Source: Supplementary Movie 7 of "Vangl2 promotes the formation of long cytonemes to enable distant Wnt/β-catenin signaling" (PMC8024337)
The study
The authors ask how the planar cell polarity protein Vangl2 affects cytonemes, thin signalling filopodia that can carry Wnt proteins between cells. They use cultured cells, zebrafish embryos, mouse intestinal cells and simulations.

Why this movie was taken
It gives a baseline view of live protrusions, cited just before the authors test an inhibitor of JNK, a kinase in the pathway. It shows cultured PAC2 cells (fibroblasts derived from zebrafish embryos) transfected with two constructs; no Vangl2 construct or drug is listed for this movie. Green is Wnt8a-GFP, the tagged Wnt signal protein; red is mem-mCherry, a membrane-anchored marker that outlines cells and their protrusions. The authors call a protrusion a cytoneme when it carries tagged Wnt8a. Single panel, live confocal imaging. The printed clock (h:mm:ss) runs from 0 to 4 min 52 s; playback is 3 frames per second. Scale bar 30 µm.

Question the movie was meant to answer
How do the thin protrusions of these cells, and the Wnt8a signal, behave over a few minutes?

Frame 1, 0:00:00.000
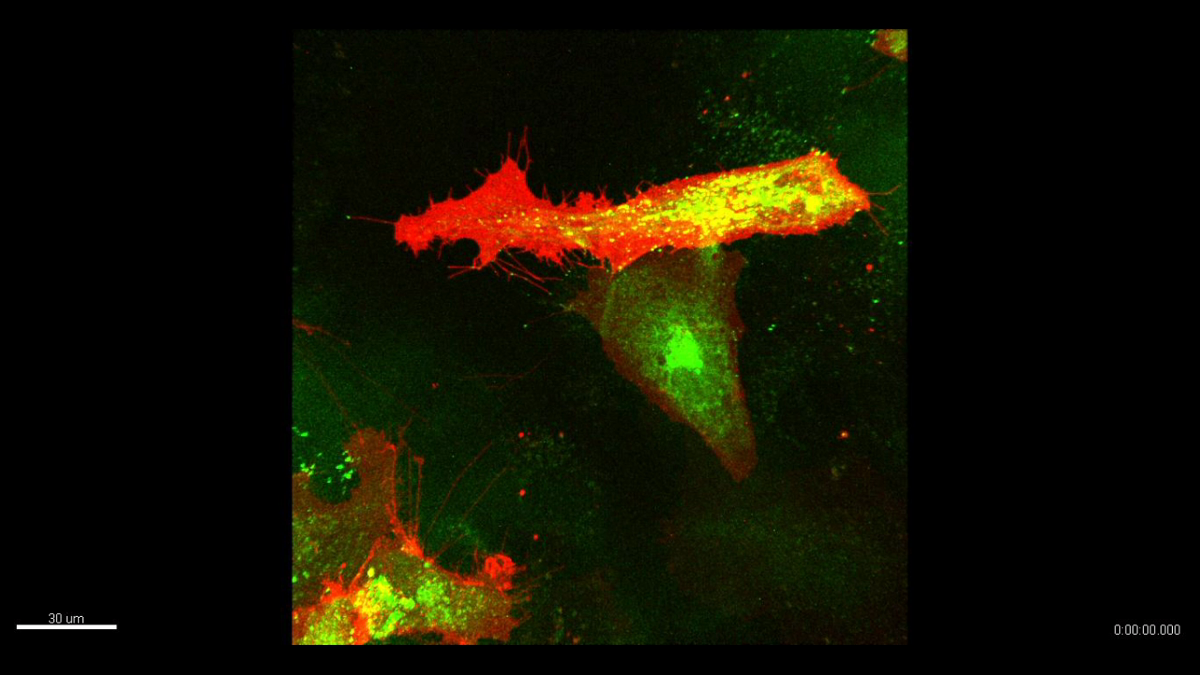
These zebrafish fibroblasts make Wnt8a and can deliver it through cytonemes. From other work, Wnts are lipid-modified in the ER, pass through the Golgi to the plasma membrane, and spread poorly by free diffusion because of the lipid. Actin-based filopodia can instead carry Wnt, often at the tip, to receptors on a neighbouring cell. The movie asks how stable these protrusions are, and whether Wnt8a moves with them, in cells with no drug or Vangl2 construct.

At the start the cells are already producing Wnt8a and extending protrusions. In the elongated cell, Wnt8a-GFP puncta crowd one half and line up along the narrower half, probably vesicles on cytoskeletal tracks. Its neighbour expresses less mem-mCherry and concentrates Wnt8a beside or over the nucleus, probably in the Golgi and ER.

The elongated cell bears short spikes around its edge and longer filopodia, mostly on the side facing open substrate. A few carry small Wnt8a spots along the shaft or near the tip, so they qualify as cytonemes by the authors' definition; many show none. The neighbour also has a fine process with a spot near its end. Longer, thinner processes leave the cell cluster, and may be retraction fibres rather than growing filopodia; a still frame cannot tell.

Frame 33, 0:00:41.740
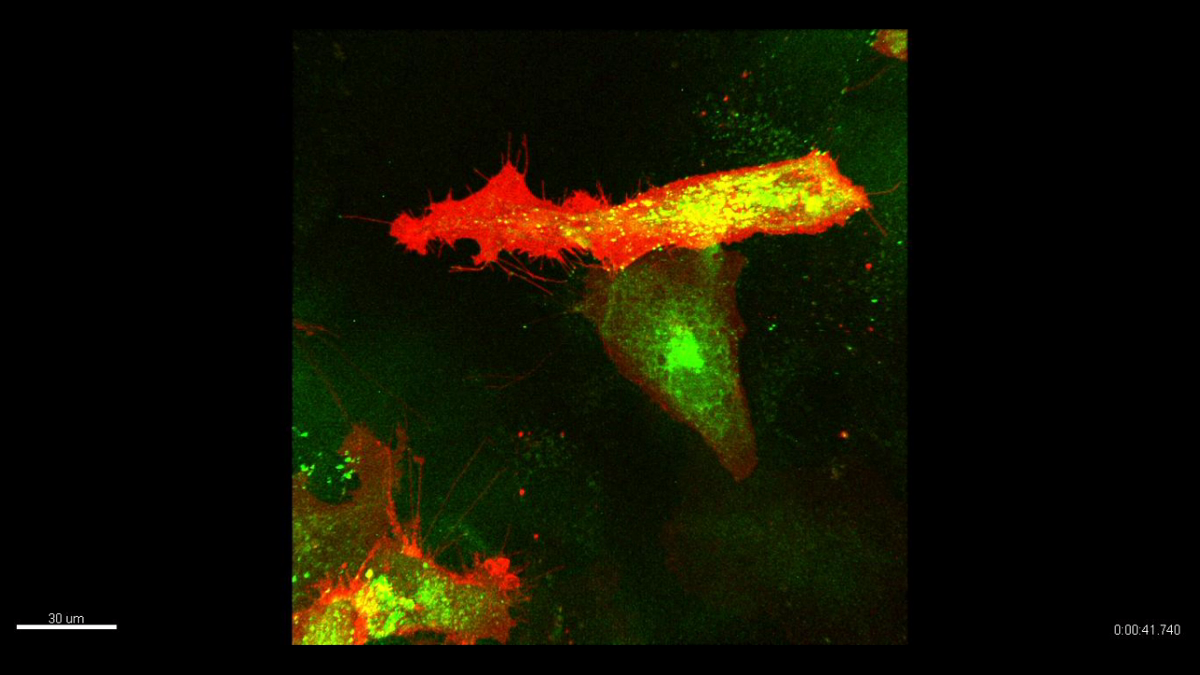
The elongated cell is remodelling its edge on two timescales: short protrusions and ruffles change within tens of seconds, while several long filopodia persist. Its narrow end creeps outward by a little over 1 µm and the filopodium ahead of it advances by about 2.4 µm, so tip and cell edge move nearly together. Actin assembly at both the edge and the filopodium tip probably drives this. The Wnt8a spot at that filopodium's tip dims to about half but stays well above background and rides outward with the tip, so here cargo is displaced by tip growth rather than by travel along the shaft.

The paired filopodia on the opposite edge shorten slightly and the bent one straightens, while short spikes along the mid-body rearrange. A curved filopodium on the underside grows about 1 µm toward the neighbour; the straight one beside it barely moves. The neighbour's distal Wnt8a spot also stays put although the pointed lobe bearing its process draws back by about 2 µm, so the process probably has an anchored tip. The neighbour's perinuclear pool persists. In the cluster, a ring-shaped membrane fold shrinks and its opening narrows gradually over the interval, possibly a macropinocytic cup closing, though no uptake is visible.

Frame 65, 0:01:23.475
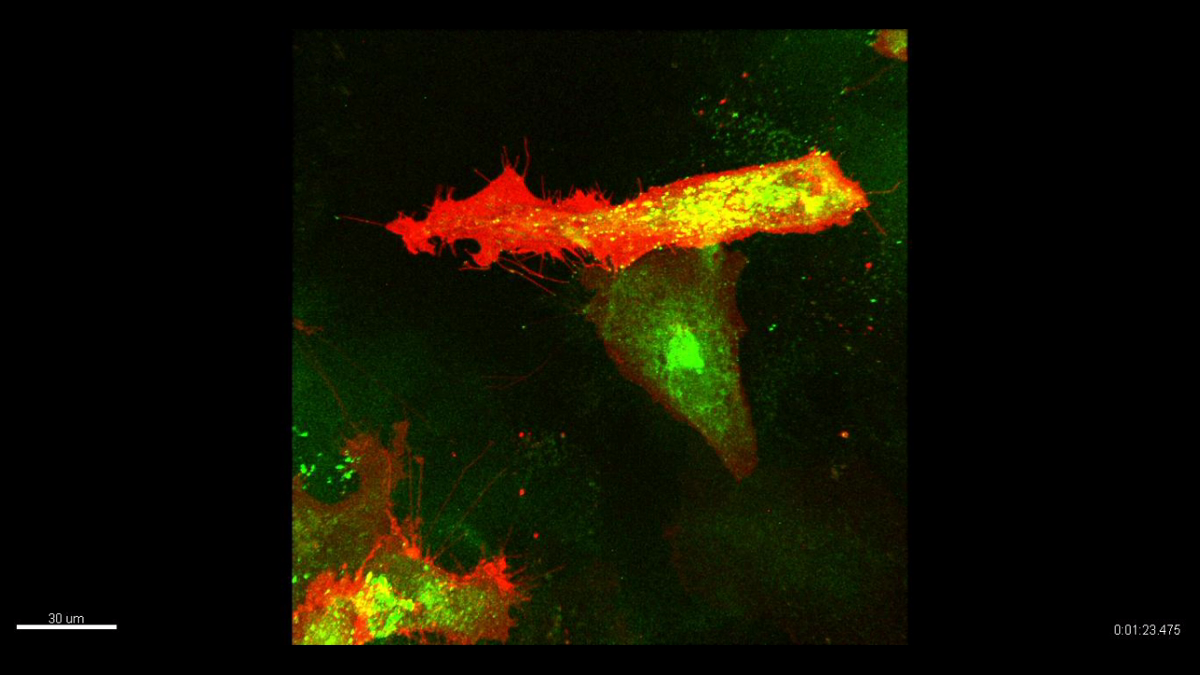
The cells keep turning over their actin-rich edges while Wnt8a cargo is carried on only a few protrusions. At the elongated cell's narrow end, the edge tapers and creeps forward by less than a micrometre, and its leading filopodium moves out by about 1 µm with its Wnt8a tip spot still in place. On the underside, the leftmost long filopodium shortens by about 3 µm, so not all the filopodia there are anchored. The straight one nearest the neighbour instead grows by almost 1 µm, carrying a faint tip spot outward, while a brighter Wnt8a spot on its shaft hardly moves, which argues against fast transport here.

In the cluster, the rounded folds of the ruffle give way to a compact core with radiating spikes within about 20 s. Arp2/3-type branched actin may be yielding to bundled filopodia; this weakens the macropinocytic-cup reading. A strongly labelled cell begins to push a broad sheet over or under its dimmer partner, advancing about 2 µm. The dimmer cell withdraws its rounded lobe, leaving spikes behind, and extends a new lobe beside it, so protrusion is shifting sideways along its edge. Most of the cluster's long straight processes barely change, fitting retraction fibres. The neighbour's distal spot and perinuclear Wnt8a persist, and no transfer between cells is visible.

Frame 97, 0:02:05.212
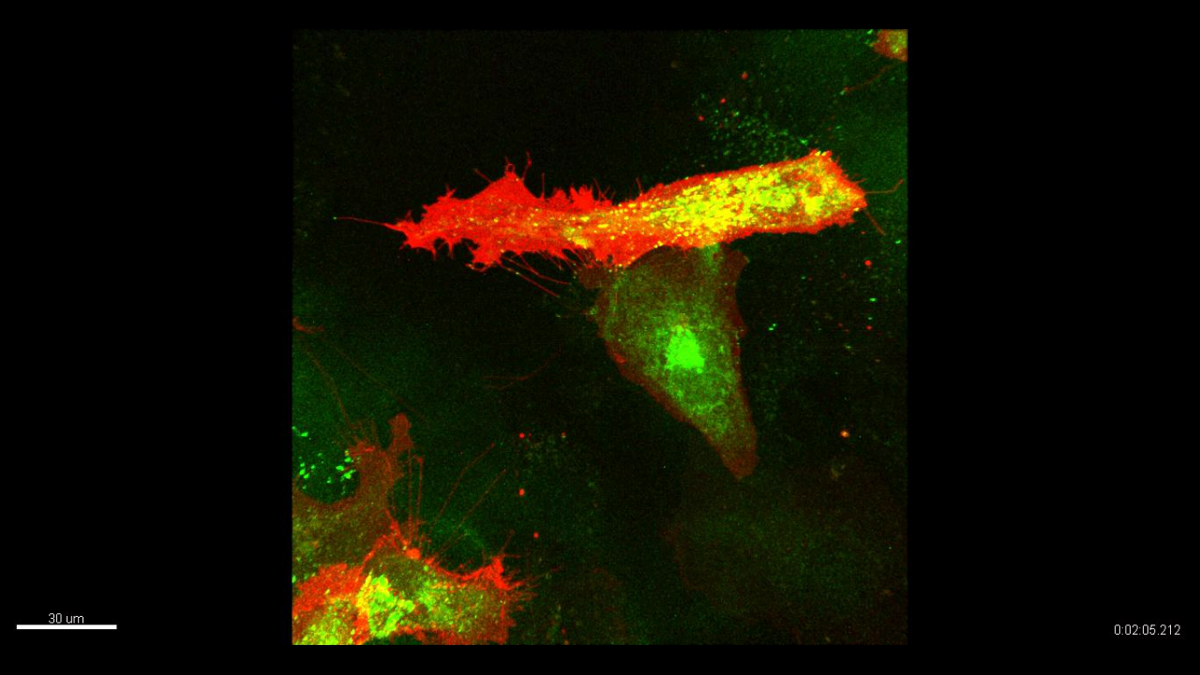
The neighbour pulls in its Wnt8a-bearing process, the fastest cargo movement so far. Its distal Wnt8a spot, fixed until now, becomes a streak pointing toward the cell body about 10 s before this frame, then reappears about 11 µm closer to the cell, having covered most of that in roughly 10 s (about 1 µm/s). The spot keeps most of its brightness and a faint process still joins it to the pointed lobe. Sudden loss of tip adhesion followed by recoil of a stretched process probably explains this. In zebrafish embryos, Wnt8a puncta have been seen released as a filopodium retracts (PMC3888416); here most of the cargo returns with the process.

The elongated cell trades broad, rounded edge for pointed protrusions. At its narrow end the blunt lobes become a spiky taper and the main edge withdraws by 2-3 µm, while the leading filopodium's tip and its Wnt8a spot still advance by about half a micrometre, so tip and edge now move apart. The curved bay on the underside opens out. The paired filopodia at the opposite peak shorten by about 4 µm and kink as they do so. The leftmost underside filopodium loses about 2 µm more, whereas the straight cytoneme nearest the neighbour gains about 1 µm with its tip spot, so stability differs between individual protrusions.

In the cluster, the strongly labelled sheet advances another 3 µm. The neighbour also raises a small mem-mCherry-rich fold on its free edge, probably a ruffle, while its perinuclear Wnt8a pool persists.

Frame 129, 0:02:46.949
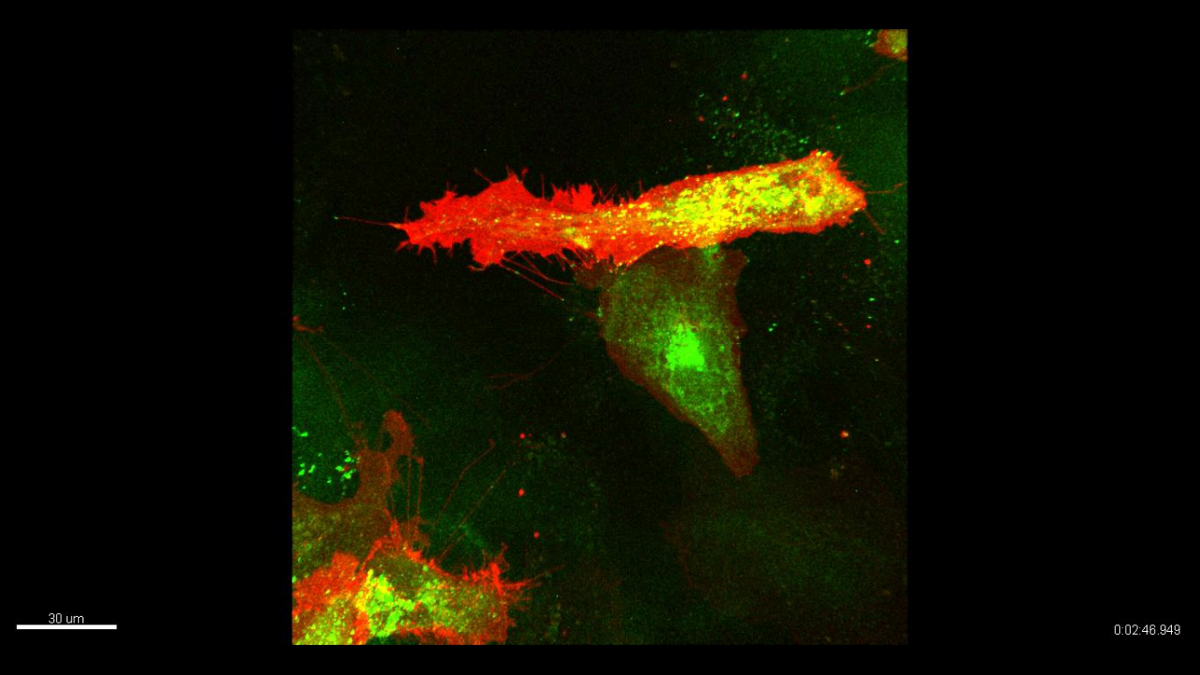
The cells keep remodelling their edges while the longest Wnt8a-bearing filopodia stay in place. Under the elongated cell, the straight cytoneme nearest the neighbour grows by about 1.7 µm. A Wnt8a spot at its tip, now clearer, moves out with the growing end, while the spot on its shaft barely moves. Cargo at the tip is therefore carried by growth, and cargo on the shaft is not, probably because actin is added at the tip while the shaft spot is held by the membrane or the bundle. The leading filopodium's tip has stalled with its spot still visible, but the cell edge behind it draws back by about another 2 µm, so its exposed shaft lengthens without tip growth. The paired filopodia on the opposite edge shorten further.

The neighbour's retracted Wnt8a spot continues inward by about 4 µm over the interval, far more slowly than its initial recoil, and stays bright.

In the cluster, the compact ruffle core thins to a narrow ridge within about 20 s as a thick spike lengthens outward from its flank, and the strongly labelled sheet advances about 3 µm more. The dimmer cell's lobe bends and a gap opens behind it, as the small spikes beside it thin out. The neighbour's edge fold also vanishes within 20-30 s, as expected of a ruffle.

A few Wnt8a-positive puncta appear abruptly in the open area and then scatter. With no visible filopodium nearby, they are probably drifting particles, not cytoneme delivery.

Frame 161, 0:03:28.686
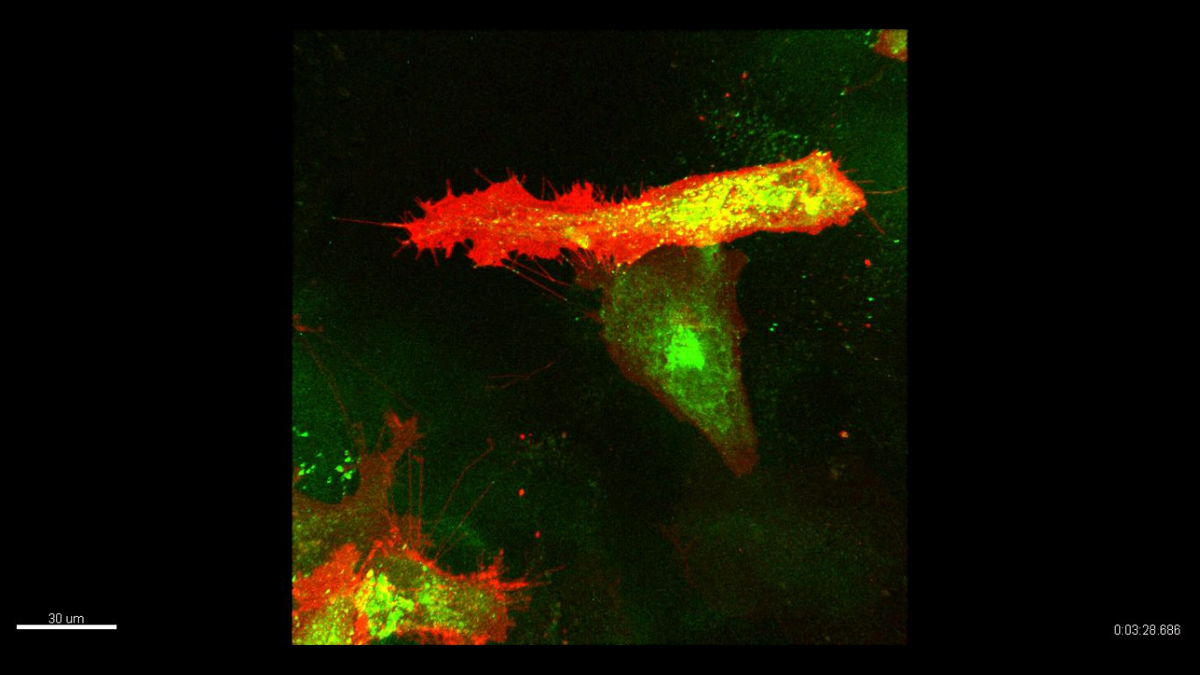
The cells recycle short-lived edge while the Wnt8a-bearing filopodia near the neighbour move only slowly. The biggest change is in the dimmer cell of the cluster. Its rounded lobe folds at the tip within about 20 s, with mem-mCherry brightening where membrane probably doubles over, and then becomes an angular end studded with short spikes. Branched actin is probably giving way to bundles again, as in the earlier ruffle.

Beneath the elongated cell, the leftmost filopodium shrinks to almost nothing, completing its slow retraction. The straight cytoneme beside the neighbour slows but still gains about 0.9 µm, its tip spot advancing with it while the shaft spot stays in place. This cytoneme could be building toward sustained contact, though no transfer is visible. The neighbour's retracted Wnt8a spot creeps a further 2 µm inward and is still bright. At the narrow end the cell edge withdraws another micrometre behind a nearly fixed filopodium tip.

One of the cluster's long straight processes shortens by about 4 µm within roughly 10 s, so they are not all static retraction fibres. The free Wnt8a puncta vanish, and another pair appears briefly elsewhere, which favours drifting particles over vesicles in a dim cell.

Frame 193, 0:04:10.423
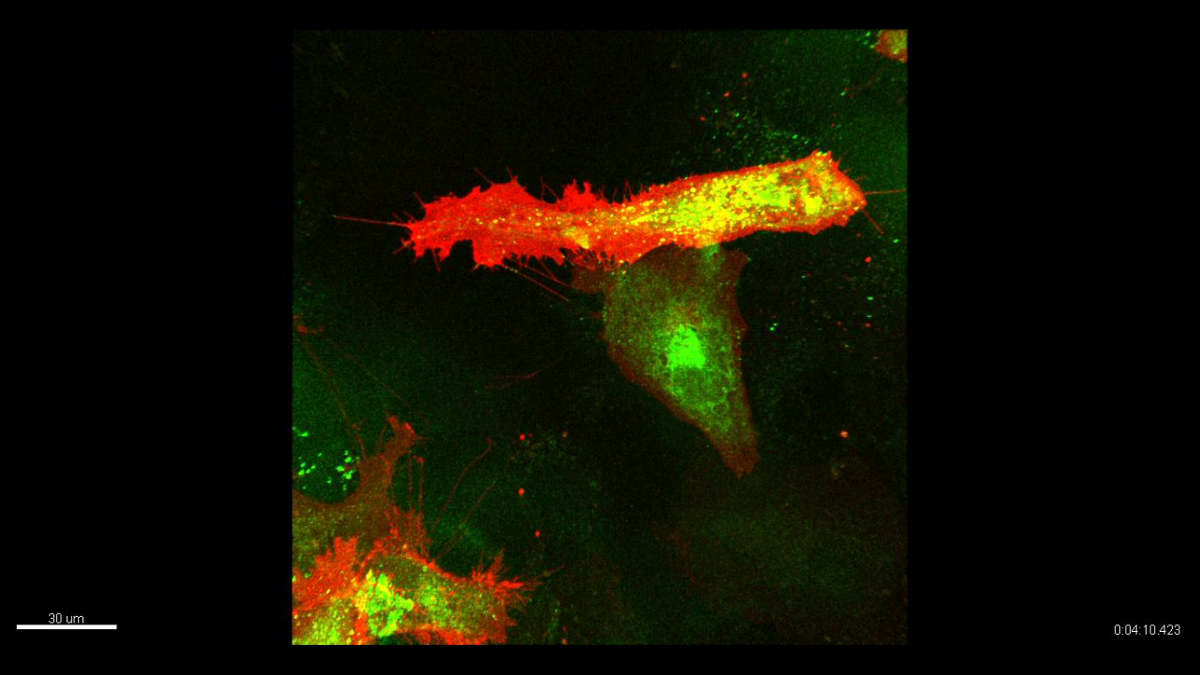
The cells keep reshaping their edges between filopodia that hold their positions. Beneath the elongated cell's narrow half, two notches merge into one rounded bay as the spiky ridge between them is withdrawn. The bay's inner limit stays where it was while its flanks push outward, so its depth comes from both withdrawal and protrusion, probably local disassembly of branched actin beside edge that is still growing. The leading filopodium's tip stays where it was, with its Wnt8a spot, while the edge behind it gives up about another micrometre.

The straight underside cytoneme now holds its length, and its shaft Wnt8a spot shifts by little or nothing. The neighbour's thin lobe spreads by about 1 µm beside or beneath these filopodia, continuing its slow advance, and overlaps the end of the curved one, so contact could be made from either side. Overlap alone does not prove contact, and no Wnt8a transfer is visible.

In the cluster, membrane begins to fill the gap between the bases of the upright straight processes, rising about 1 µm along them, and the strongly labelled sheet gains about 3 µm more. The processes hold their positions, fitting substrate anchorage, and may guide the spreading edge. The dimmer cell's lobe narrows and bends, and over the last 20 s mem-mCherry concentrates in a streak at its tip, probably a new membrane fold. The neighbour's perinuclear Wnt8a pool persists, with no visible burst of export.

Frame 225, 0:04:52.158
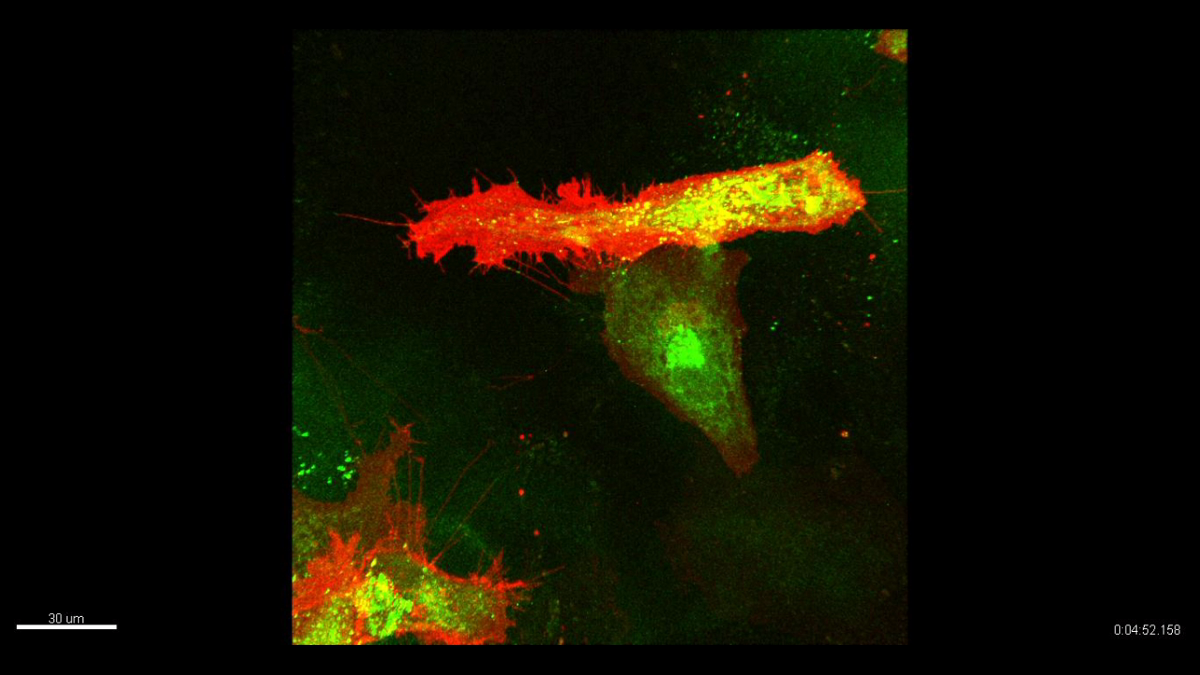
The cells finish as they began, remodelling actin-rich edges rapidly while the best-defined Wnt8a cytoneme stays in place. Beneath the elongated cell's narrow half, the rounded bay becomes shallower and more open, so local edge withdrawal is partly reversible. On the opposite edge, a spiky tuft rounds into a small folded lobe, probably a ruffle. The leading filopodium bows along its shaft, its tip staying within about 1 µm of where it was and the edge behind it no longer withdrawing. Its Wnt8a tip spot stays visible until this last frame, where it fades markedly; one frame cannot separate cargo loss from a change in focus.

In the cluster, the membrane between the upright processes climbs another 2-3 µm and brightens, so the cell is spreading along processes that had looked like passive retraction fibres. The dimmer cell's folded tip opens within about 20 s into a star of short spikes, repeating its earlier fold-to-spike change. The straight underside cytoneme lengthens by no more than about half a micrometre, with Wnt8a spots on its shaft and near its tip essentially stationary. The neighbour's retracted spot remains near its edge. Puncta inside the elongated cell do rearrange, so cargo can move in the cell body while cytoneme spots seem held. Persistent cytonemes could sustain contact, but no clear Wnt8a transfer is seen.

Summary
These fibroblasts make Wnt8a, move it in vesicles and present some of it on filopodia. Wnt8a-GFP stays concentrated beside or over the neighbour's nucleus, probably in Golgi and ER, and crowds one half of the elongated cell, where puncta rearrange.

Cell edges remodel within tens of seconds. In the cluster, a ring-shaped fold shrinks and becomes a spiky core by 1:23, and another fold opens into spikes by 4:52, probably a shift from branched to bundled actin. More steadily, a strongly labelled sheet advances about 13 µm over or under its dimmer partner between 0:42 and 4:52, and after 3:29 membrane spreads along the upright straight processes.

Filopodia behave individually. The elongated cell's leading filopodium advances about 3 µm with the edge until 1:23; the edge then withdraws 6-7 µm behind a nearly fixed tip. The paired filopodia on the opposite edge largely retract by 2:47, and the leftmost underside filopodium almost disappears by 3:29. The straight underside cytoneme grows about 5 µm by 3:29, then nearly stops. The neighbour's process abruptly retracts about 11 µm around 1:55-2:05 and keeps its Wnt8a spot.

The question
The movie answers the protrusion part clearly and the Wnt8a part only partly. Ruffles and short spikes turn over within tens of seconds, while long filopodia extend, stall or retract over minutes. Wnt8a marks only a few filopodia. Where it sits at a tip, it moves with the tip: outward at about 1-3 µm/min on growing cytonemes, and inward at about 1 µm/s when the neighbour's process recoils. Shaft spots on the underside cytoneme stay nearly fixed even while its tip grows. No fast transport along a stationary cytoneme, confirmed contact or transfer is visible. Weak signal and the 10 s frame interval limit spot tracking. Without Vangl2 or JNK manipulation, this is only a baseline.

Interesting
1. The leading filopodium's exposed length rises from about 13 to over 20 µm after 1:23 because the cell edge withdraws, not because its tip advances. Length alone may therefore misreport growth. I am confident of the geometry but not of adhesion. In other fibroblasts, adhesions on filopodium shafts mature as the lamellipodium beside them advances and retracts (PMC4167701). Imaging actin with paxillin or talin would test this.

2. The neighbour's process keeps most of its Wnt8a when it recoils, whereas release during filopodium retraction has been recorded in zebrafish embryos (PMC3888416). Whether cargo is left behind may depend on a receiving cell holding the tip. This is one event. Comparing retractions with and without contact, using a labelled receptor, would test it.

3. The elongated cell's Wnt8a-rich half bears few long filopodia; most arise from its Wnt8a-poor half. Cargo supply and filopodium initiation may be separately polarised, though overexpression could create the pattern in one cell. Many cells could be scored with endogenously tagged Wnt8a and a Golgi marker.

4. Wnt8a puncta persist beside the elongated cell's Wnt8a-rich half without clear mem-mCherry outlines. They could be Wnt8a taken up by an unlabelled cell, deposited material or vesicles in a dim producer. My confidence in uptake is low. Co-culture with separately labelled receiving cells and a Wnt reporter would distinguish these.

